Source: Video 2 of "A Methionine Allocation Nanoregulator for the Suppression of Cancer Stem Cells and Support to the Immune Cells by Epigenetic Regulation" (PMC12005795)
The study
The authors build a nanoparticle (AS-F-NP) from a fluorinated polycation crosslinked with an oxaliplatin prodrug. It carries siRNA against the methionine transporter Lat4 and is coated with the DNA aptamer AS1411. They test how it behaves in tumour cells and in mice.

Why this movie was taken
It is part of the description of nanoparticle handling by cells. Live mouse B16-F10 melanoma cells were stained with Hoechst 33342 (blue, nuclei) and LysoTracker Green (green, lysosomes); nanoparticles carrying Cy5-labelled siRNA (red) were then added and confocal imaging was started. Single merged panel. The supplement says images were taken every 3 min for 1 h, "at the plane of the translational Z-axis"; the file has 30 frames, more than this schedule gives, so the time per frame is uncertain, and it is unclear whether the focal plane also shifts between frames. There is no printed clock. A scale bar is drawn, but its length is not stated.

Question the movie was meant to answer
Where is the siRNA signal relative to the cells and their lysosomes, and does this change over the recording?

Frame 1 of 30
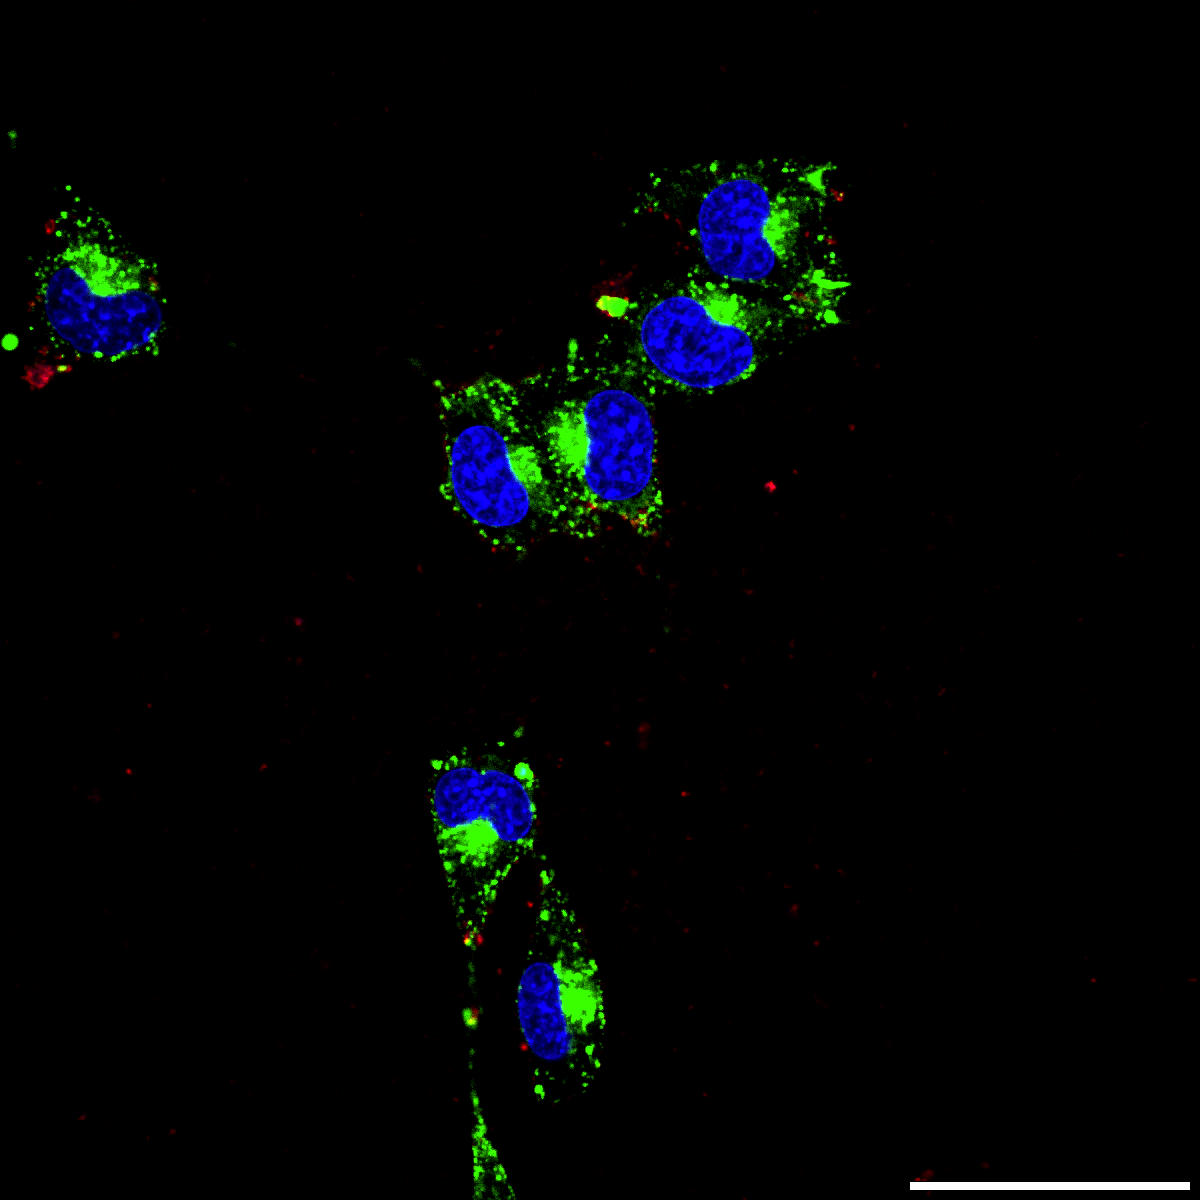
These are B16-F10 melanoma cells, whose endocytic pathway is about to handle a nanoparticle cargo. LysoTracker collects in acidic compartments, so it marks late endosomes as well as lysosomes. In each of the seven nucleated cells, these organelles crowd beside the nucleus, mostly in a notch, with smaller ones scattered to the cell edges. This is the usual arrangement when dynein carries lysosomes toward the centrosome (PMC9452499), which probably sits in the notch. An eighth cell reaches in from the edge of the field as a process full of acidic organelles.

The particle's AS1411 coat is known to bind nucleolin, which many tumour cells display on their surface (PMC10551449). Bound particles would normally be endocytosed, carried inward and acidified, and the siRNA must leave these vesicles to reach the RNA-silencing machinery in the cytosol. The movie tests how far along that route the Cy5 label gets, though Cy5 cannot show that the siRNA is intact or active.

Particles have already begun to bind. Most bright Cy5 lies along cell margins and on two clumps without a visible nucleus, one beside the leftmost cell and one around a LysoTracker-bright body next to the top pair, perhaps a cell fragment. Loose specks in the medium are many but hold only about 15% of the bright Cy5 area. The perinuclear lysosome clusters and nuclei lack obvious Cy5. A few peripheral spots carry both labels, which could mean early uptake, but a single plane cannot separate it from particles stuck to the surface.

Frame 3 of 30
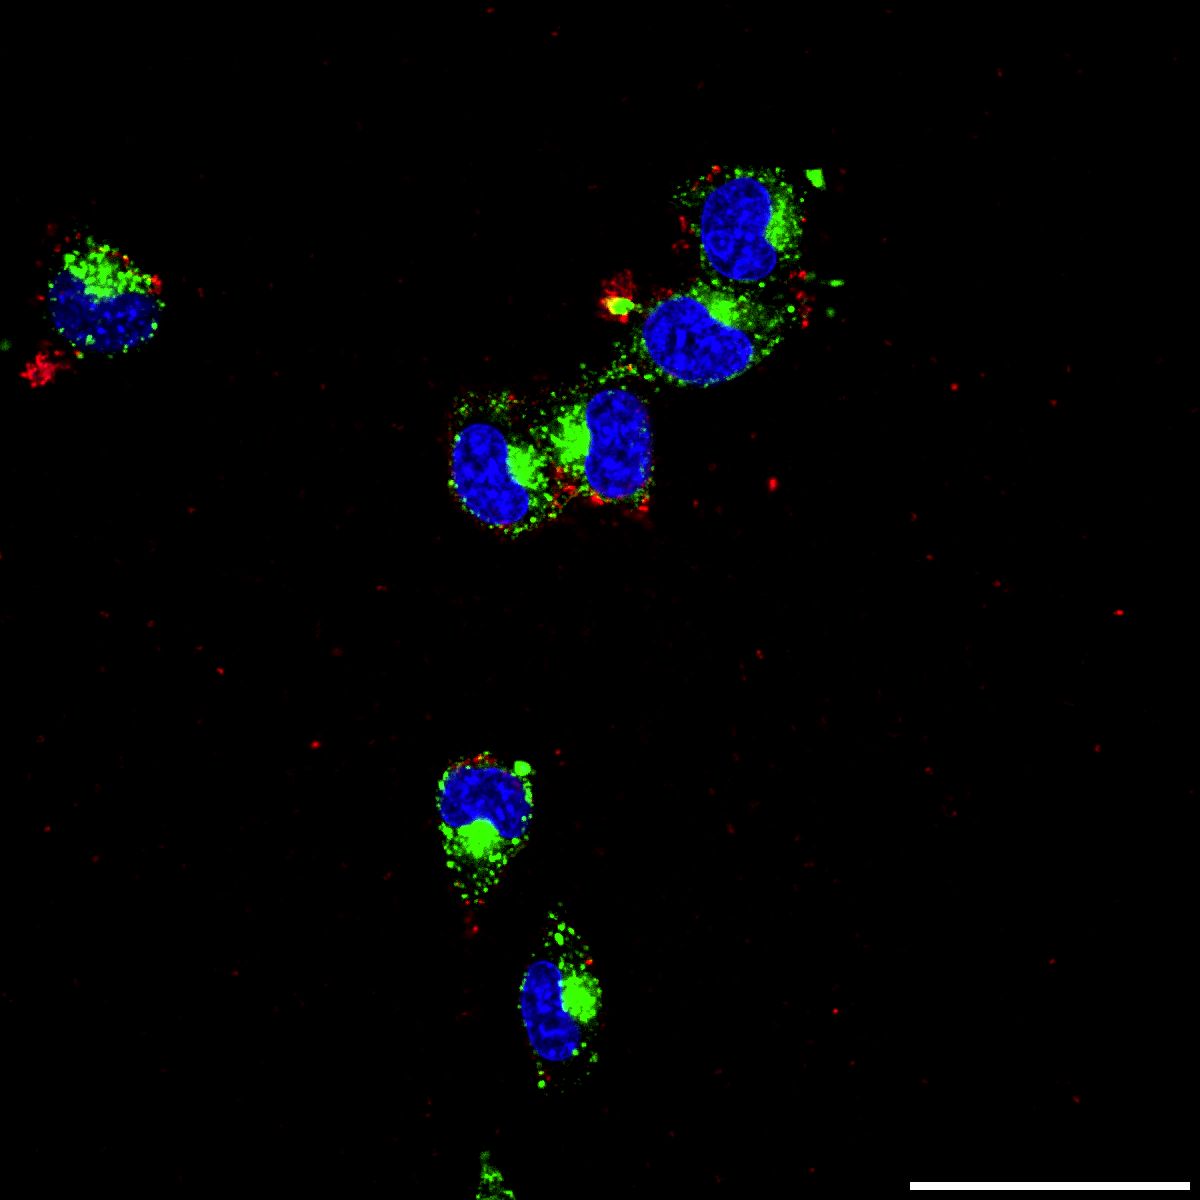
The melanoma cells now carry more Cy5-siRNA at their borders, which fits particles binding the surface, perhaps with the first endocytosis. Patches have appeared or brightened along the lower edge of the paired cells, on the flanks of the uppermost cell and over the top of the nucleus in the upper of the two lower cells. Most lie beside LysoTracker-marked organelles rather than on them, and the perinuclear clusters still lack obvious Cy5. This cargo is therefore either outside the cell or in early endosomes too weakly acidic to stain.

All seven cells also lose their thin outer margins together, and the long process below the lower pair largely disappears, while nuclei barely move. Simultaneous retraction is possible, but a focal plane rising from the flat cell base explains it better; LysoTracker puncta now overlie the leftmost nucleus. Some of the Cy5 gain may therefore be particles already on higher membrane. Most loose specks change position between frames, as particles drifting in medium would.

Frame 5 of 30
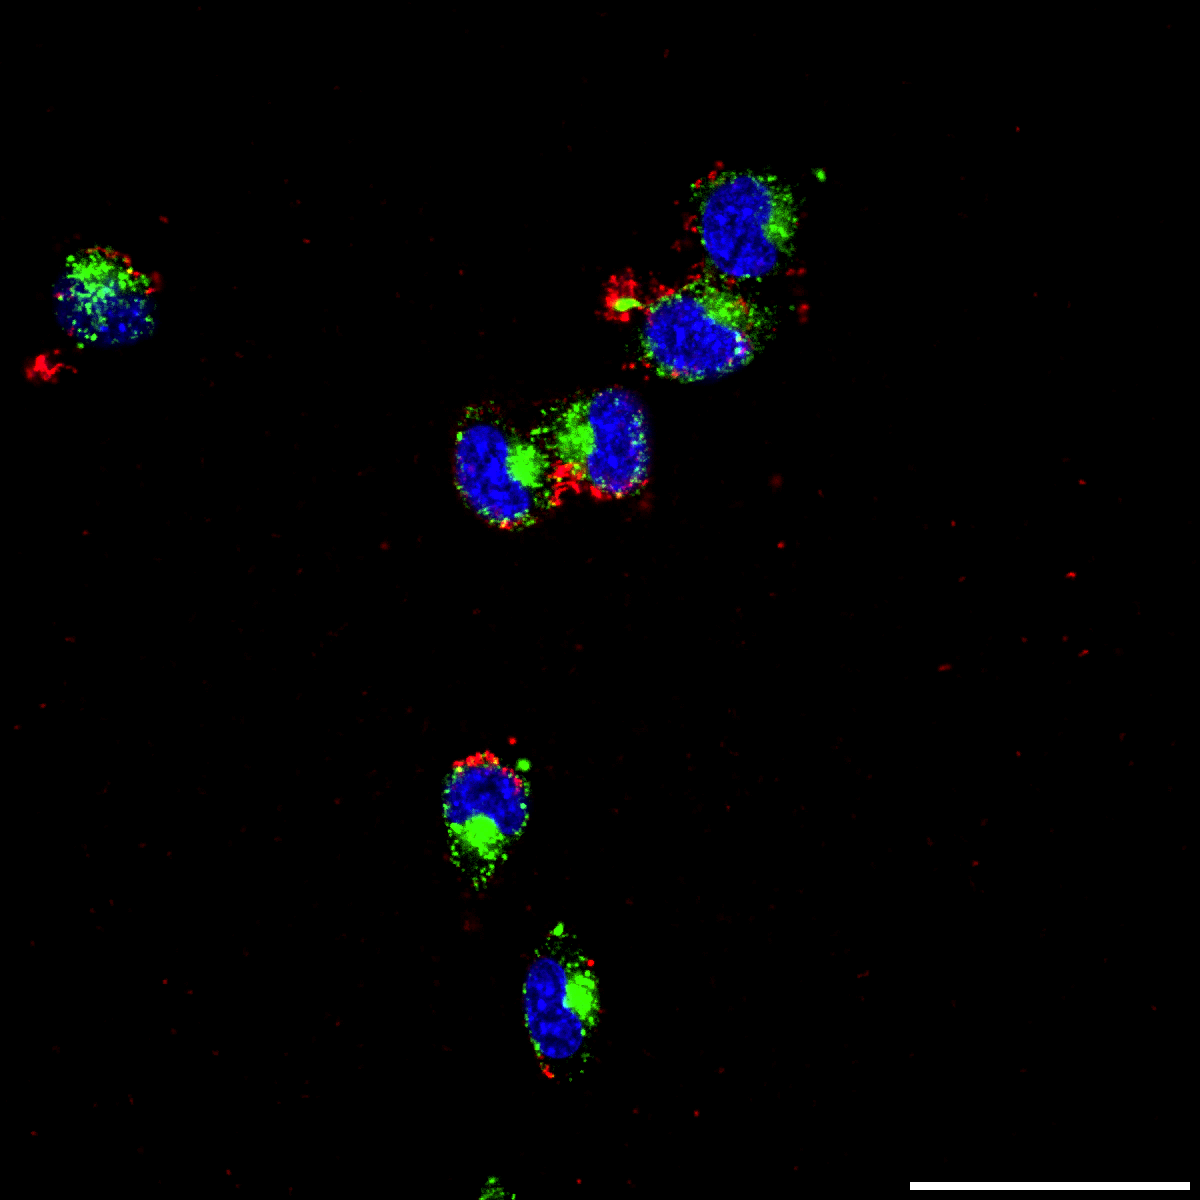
The melanoma cells are holding still more Cy5-siRNA at their edges, and it is gathering into dense patches rather than spreading evenly. The cap over the nucleus of the upper of the two lower cells thickens from frame to frame, a curved band brightens below the paired cells, and new spots line the margin between the top two cells. Particles probably keep binding and clustering on membrane, perhaps in folds or early endosomes. A few spots, mainly at the lower edges of the paired cells, now overlap LysoTracker, which could mean first entry into acidic vesicles or simply stacking in depth. The perinuclear lysosome clusters still lack clear Cy5, so bulk delivery there is not evident.

Cell outlines shrink further, and LysoTracker puncta now overlie three nuclei, strengthening the case for a rising focal plane. Some Cy5 gain may thus come from higher membrane, and spots over nuclei probably lie above them, not inside.

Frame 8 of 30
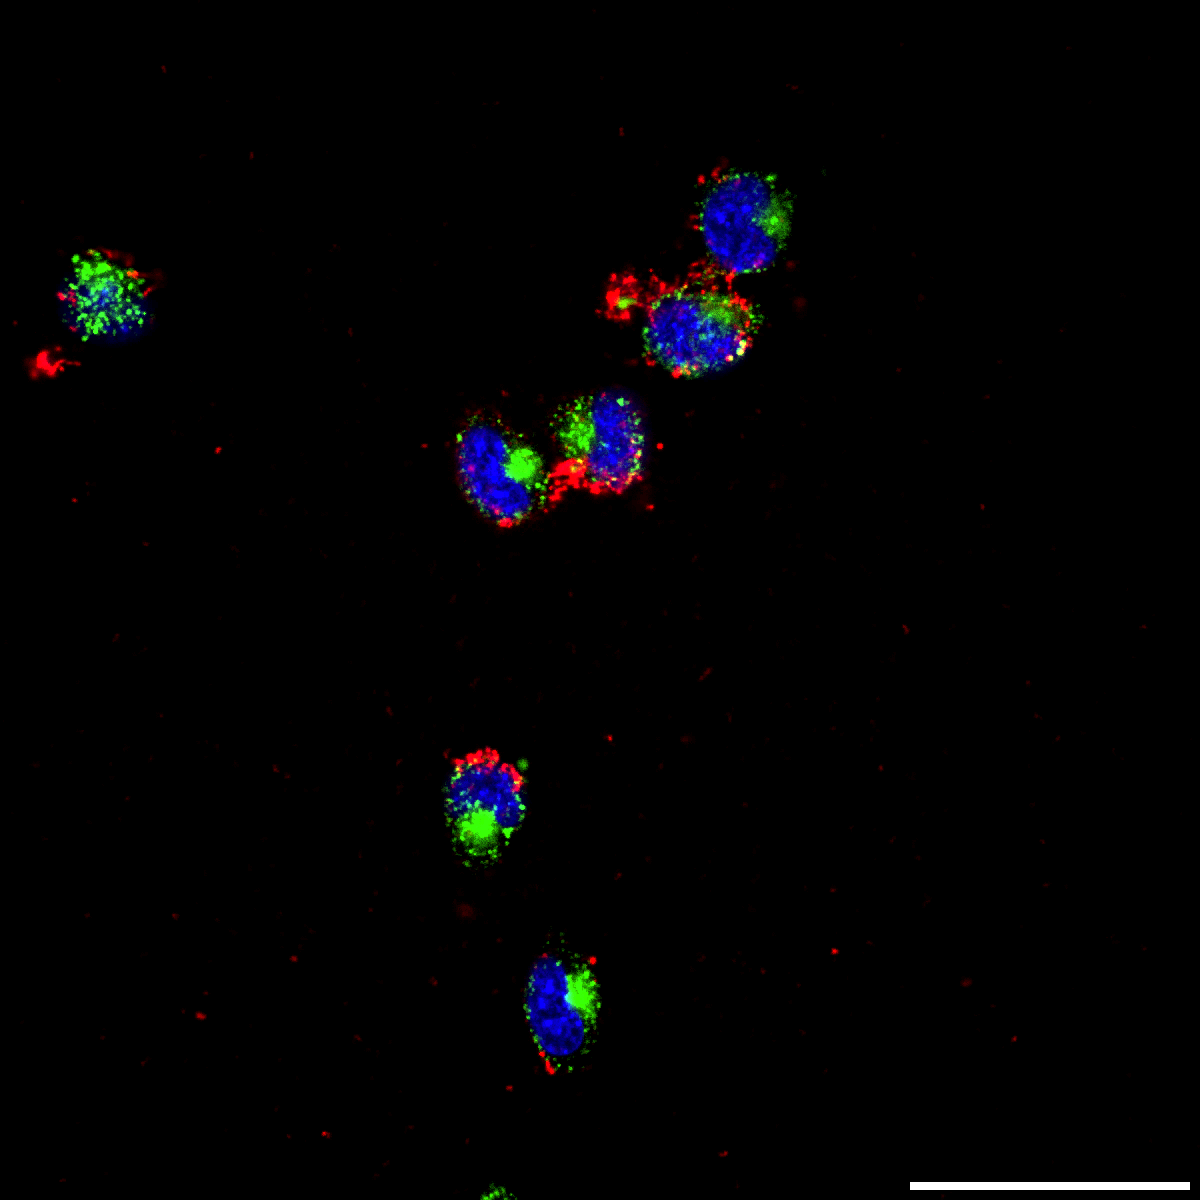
The melanoma cells are probably moving their first Cy5-siRNA into acidic endosomes near the surface. At the outer rim of the lower cell in the top pair, a short row of LysoTracker-marked organelles carries Cy5 in every frame of this interval, and more double-labelled spots line the outer side of the right-hand paired cell. Overlap that persists in place argues against drifting particles, though a particle on the membrane above an organelle could still look the same.

Most cargo remains outside this compartment: the patch between the paired cells thickens and Cy5 extends further around the lower cell of the top pair, while the perinuclear clusters still show little.

Cy5 specks now overlie several nuclei, but so do more LysoTracker puncta, while the leftmost nucleus fades beneath them. Nuclei contain no lysosomes, so the plane is probably approaching the cell tops, and these specks do not show nuclear entry.

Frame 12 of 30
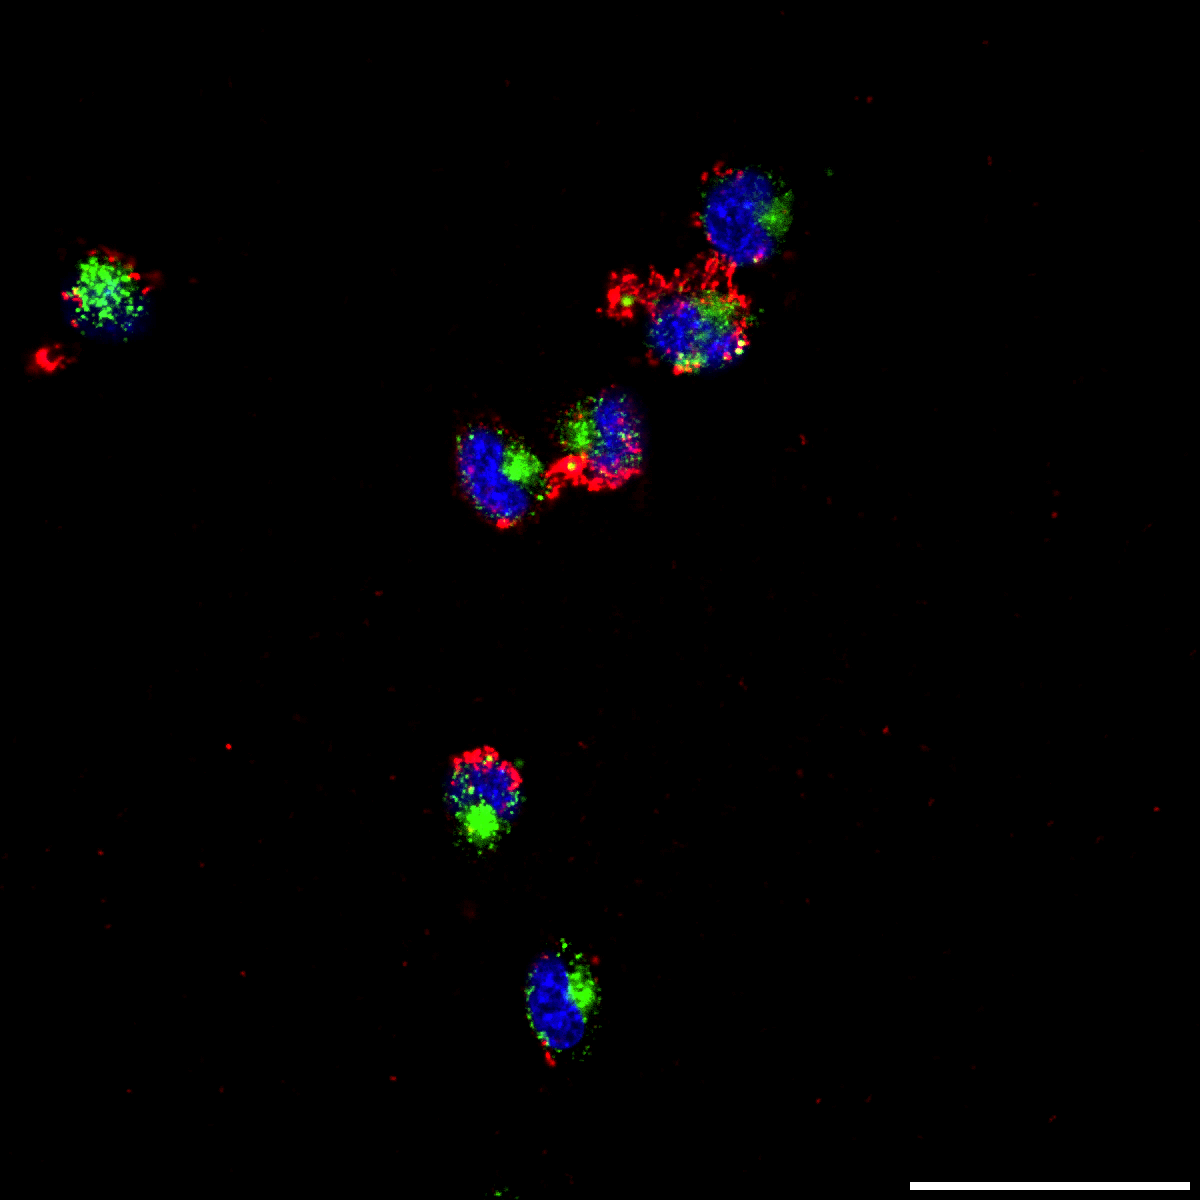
The melanoma cells go on gathering Cy5-siRNA at their edges, but no more of it enters acidic compartments: Cy5 area grows by about 17% over this interval while the area sharing LysoTracker stays the same, near a tenth of the Cy5. In the lower cell of the top pair, the double-labelled row persists as bright rounded bodies, and LysoTracker organelles gather beside the Cy5 patch at its lower edge. A compact LysoTracker spot also becomes distinct inside the Cy5 mass between the paired cells, and another shows in the cap of the upper of the two lower cells. Acidification of internalized particles or fusion with existing late endosomes could produce this, as could organelles coming into focus.

On the outer side of the right-hand paired cell, LysoTracker weakens while Cy5 remains. That need not mean endosomal escape: focal shift or dye loss fits too, and Cy5 stays punctate rather than spreading through the cytosol.

Cy5 strands now bridge the top pair more clearly, probably particles coating membrane protrusions. The main perinuclear clusters still show little cargo, so long-range inward transport is not yet evident.

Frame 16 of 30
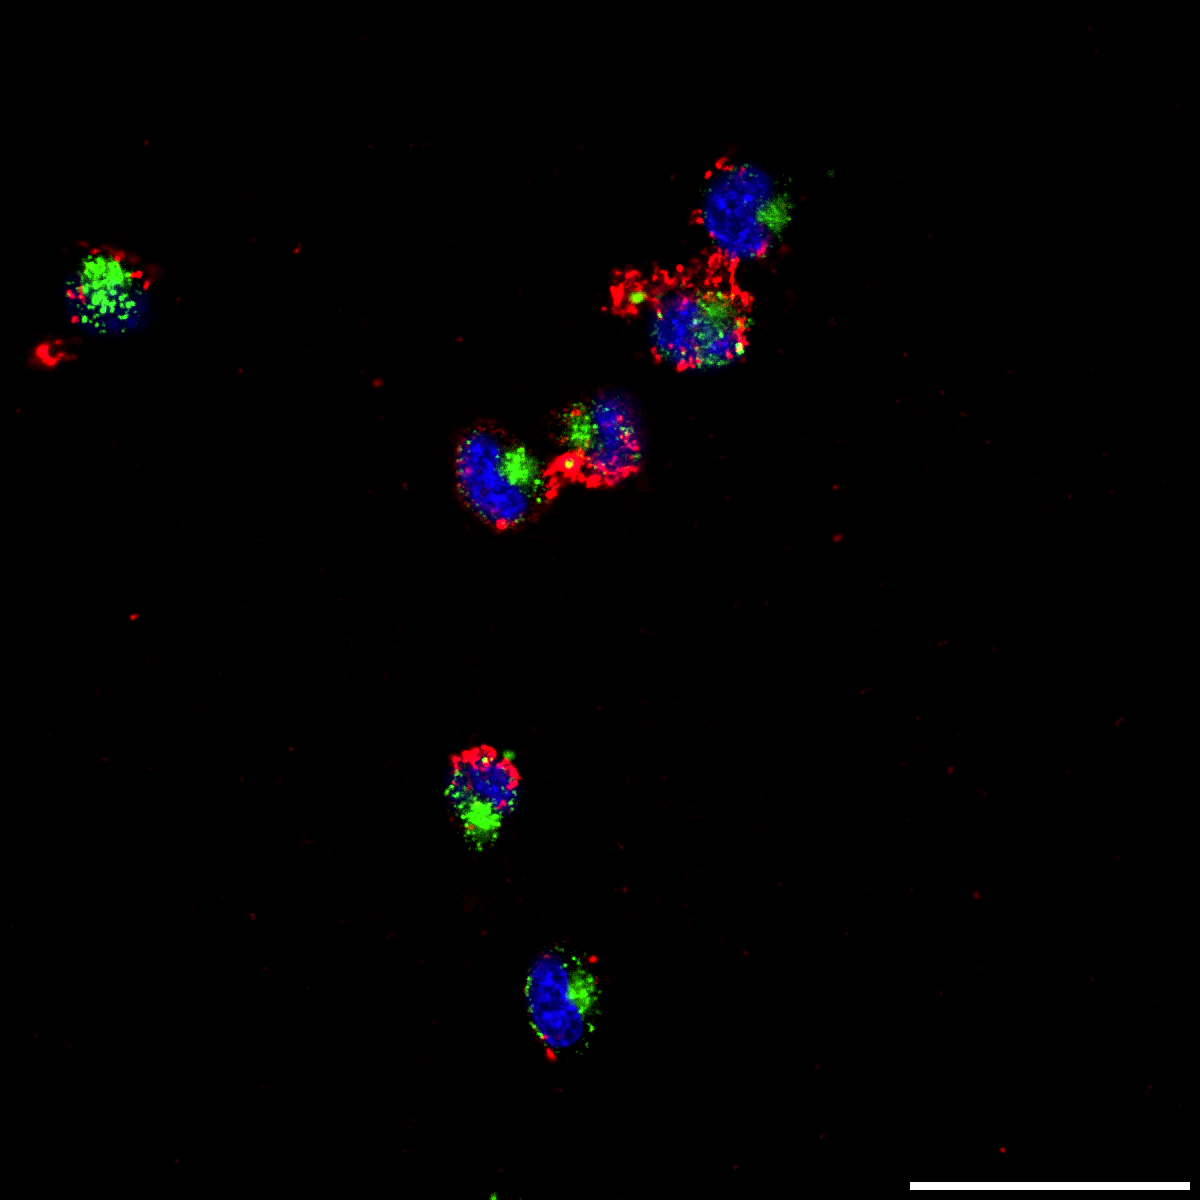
The melanoma cells have settled into a slow phase in which Cy5-siRNA stays mostly at their edges, its area growing only about 4%, and only a few acidic compartments hold it stably. The LysoTracker-marked spots inside the Cy5 mass between the paired cells and in the cap of the upper of the two lower cells persist in every frame, so stable association is more likely than chance overlap.

The lower cell of the top pair is less steady. Its double-labelled row dwindles to about one bright body, and the LysoTracker organelles beside its lower Cy5 patch fade by the last two frames while discrete Cy5 spots remain. That gathering was therefore transient and weak evidence of loading. Organelle movement, focal shift or dye loss could explain it; the polycation buffering endosomal acid is possible, but Cy5 shows no cytosolic spread that would indicate escape.

A Cy5 spot now persists at the edge of the perinuclear cluster in the upper of the two lower cells, and a few touch the right-hand paired cell's cluster. Limited inward delivery is possible there, but bulk delivery is still not evident.

